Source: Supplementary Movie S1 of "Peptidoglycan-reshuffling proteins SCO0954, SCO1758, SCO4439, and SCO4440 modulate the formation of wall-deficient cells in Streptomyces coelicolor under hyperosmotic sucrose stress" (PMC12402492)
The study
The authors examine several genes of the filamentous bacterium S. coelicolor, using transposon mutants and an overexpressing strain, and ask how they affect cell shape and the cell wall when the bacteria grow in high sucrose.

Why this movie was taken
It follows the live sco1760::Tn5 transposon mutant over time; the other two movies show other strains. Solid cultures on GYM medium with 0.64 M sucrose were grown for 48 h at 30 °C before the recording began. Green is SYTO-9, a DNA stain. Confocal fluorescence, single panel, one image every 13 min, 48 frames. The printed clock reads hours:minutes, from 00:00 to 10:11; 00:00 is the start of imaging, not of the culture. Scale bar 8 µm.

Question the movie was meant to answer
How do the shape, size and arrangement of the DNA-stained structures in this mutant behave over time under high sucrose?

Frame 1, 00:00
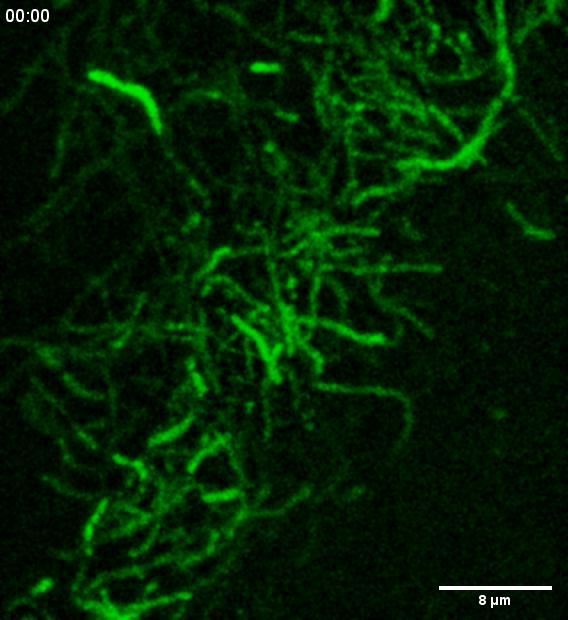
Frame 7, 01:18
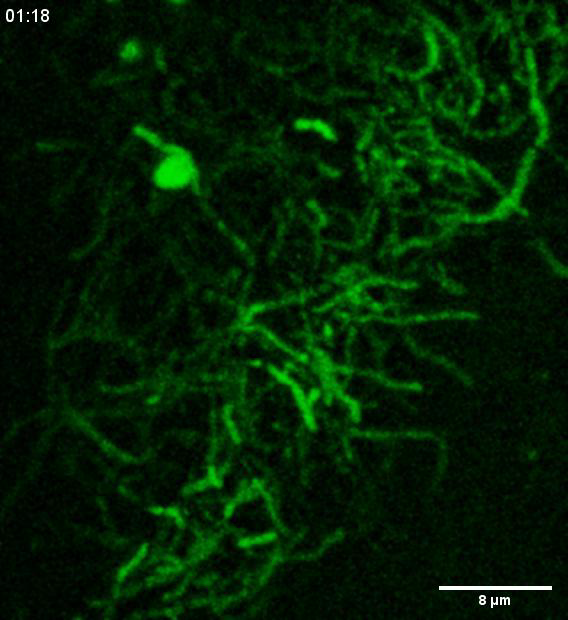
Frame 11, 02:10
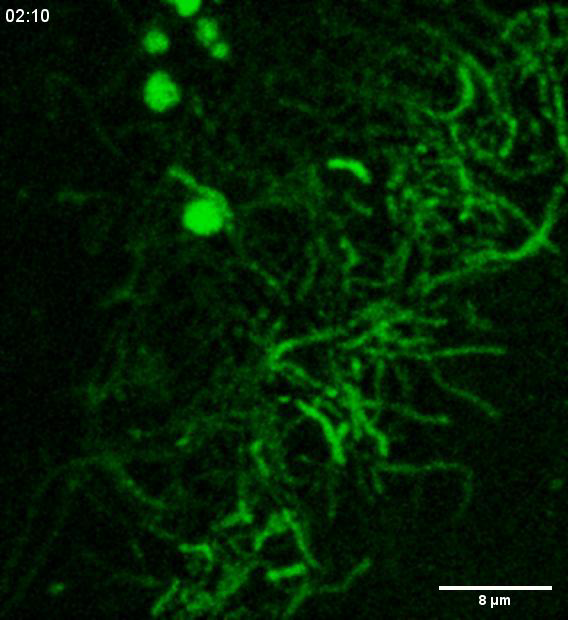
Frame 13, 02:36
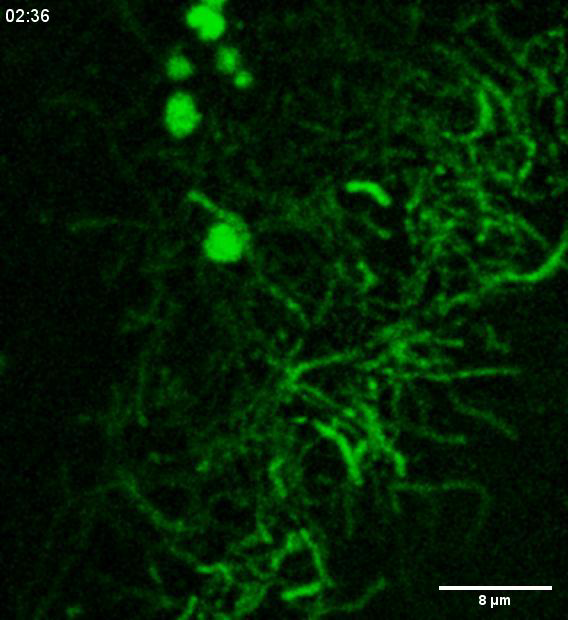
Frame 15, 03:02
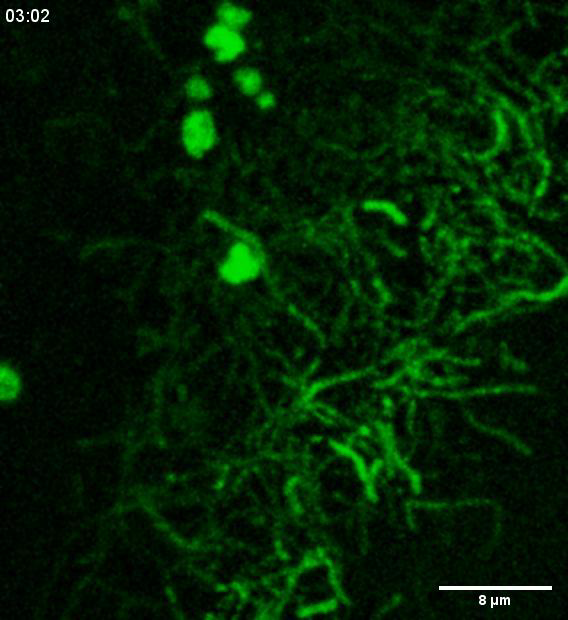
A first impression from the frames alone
Rounded cell erupts from the side of a hypha, at or beside a bend, not from a free tip. Seen: the segment is a bent rod at 00:52, has a bulge beside its bend at 01:05, and carries a body about 3 µm across at 01:18. The arm toward the mycelium seems to lose its bright content into the body while the outer arm stays a filled tube. Established: stress-induced wall-deficient S-cells described in other filamentous actinomycetes are extruded at hyphal tips, where new wall is made. Inference: lateral failure would point to a weak site such as a curved wall, cross-wall or incipient branch. A 3 µm sphere also holds several times the volume of the visible segment, so water uptake or inflow from linked compartments is needed.

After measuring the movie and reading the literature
Round cell bulges from side of bacterial filament
In one bacterial filament under high sugar, a round cell nearly 3 µm wide swelled out of the inner side of a bend within about 26 minutes and later separated, an event the source paper already shows and calls a lateral evagination.

What could not be tested comes first. One DNA-stained plane every 13 minutes cannot show whether this cell lacked a wall, whether it was alive, how deep it was, or whether a cross-wall or young branch lay at the site. There is one traceable event, in one hypha.

Streptomyces adds new wall at its filament tips. Under strong sucrose stress, filamentous actinomycetes can release wall-deficient cells; in Kitasatospora they leave at tips, including branch tips. The first reader saw one leave from the side.

The event is there. A bent, bright segment keeps its shape for five frames. At frame 6 a bulge sits on the inner side of the bend, and by frame 7 it is 2.9 µm across. The old outline persists beside it, and the visible outer end stays in place 3.9 µm away. The body later moves off while the hypha keeps its bent course. If spherical, it holds about three to four times the segment's volume, by my estimate.

Some measurements went against a stronger reading. The outer arm dims by 19%, but so do 5 of 26 bright control points. The inner arm dims by about a third beside the bulge at frame 6, yet its far end does not differ from frames 1-4, and body glow contaminates later frames. Emptying of the hypha into the cell is suggested, not shown. A second sphere grows into view at the same frame with no visible parent, so focus cannot be ruled out as a contributor to sphere appearance, although this bulge is fused with its tube from the start.

The best explanation is side-wall escape, about 0.8 likely. Side position and swelling are seen. A wall opening, a role for the bend and inflow are inferred. Of two spheres watched growing in this movie, one came from a hypha's side; the other two movies have none traceable, and some of their spheres sit at hyphal ends. Side exit is not shown to be the rule.

The source paper already reports it. Its text describes lateral evaginations and cites this movie, and Fig. 5a shows this same hypha. Stills of this mutant show dead round bodies and round bodies with wall stain too. An S. lividans study had described smaller bulges alongside hyphae and at bent sites rich in wall precursors. Only the measurements in one hypha are left as new. Mapping many exits against bends, tips and septa remains to be done.

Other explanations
(1) Exit from a hidden incipient branch or branch tip at the bend: about 0.25, a sub-case of lateral emergence. For: in K. viridifaciens branches also extrude S-cells. Against: no stub seen in frames 1-5. Not separable.
(2) Exit at a hidden cross-wall or abutting hyphal ends at the bend: about 0.1. No septum marker; staining is continuous before and after.
(3) Pre-existing sphere drifting into focus over the hypha: about 0.07, raised because another sphere appeared at frame 6 without a parent. Against: it first appears fused with the tube at the bend and grows from 2.3 to 2.9 µm, and the paper reads this hypha as evagination.
(4) Swelling after damage or death: about 0.1. For: the paper reports PI-positive bulging hyphae, and PI-positive round bodies are shown in this mutant. Against: the hypha persists and is bright later; SYTO-9 alone cannot prove viability.
(5) A walled swelling instead of a wall-deficient cell: open. Fig. 2 and Fig. S1c of this mutant show round bodies with WGA signal as well as without.

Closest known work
PMC12402492 (source, opened): this same event, reported as lateral evagination.
PMC6279842 (opened, passages): K. viridifaciens S-cells extruded at hyphal tips after growth arrest, also from branches; the filament resumes growth. Same: osmolyte-driven extrusion, surviving filament. Differs: tip, not side.
PMC4476819 (opened, passages): S. lividans 0.5-1 µm bulges at tips, alongside hyphae and at branch starts; fluorescent vancomycin is intense at a few kinked or bent sites that match bulges. Differs: small vesicle clusters, not a 3 µm DNA-stained cell.
PMC13238533 (opened, one passage): S-cells in wild-type S. coelicolor on other medium; site of origin not seen in that passage.
PMC9981463 (abstract only): Listeria L-forms extruded by turgor after wall damage.
Left as new: only the measurements in one hypha (size, timing, position on the concave side).

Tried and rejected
DNA budget from total fluorescence: rejected, display clipped and one plane only. Inner-arm scan at fixed rows: picked up the body, replaced by ridge scans, whose frames 7-9 proved contaminated near the body. Dimming of both arms as proof of drainage: withdrawn, since 5 of 26 control points dim as much as the outer arm. 'Refilling' of the hypha: withdrawn, since later brightness may reflect stain or focus changes. A parent hypha for the second sphere at frames 6-8: none visible. Live lateral eruptions in the other two movies: none traceable.

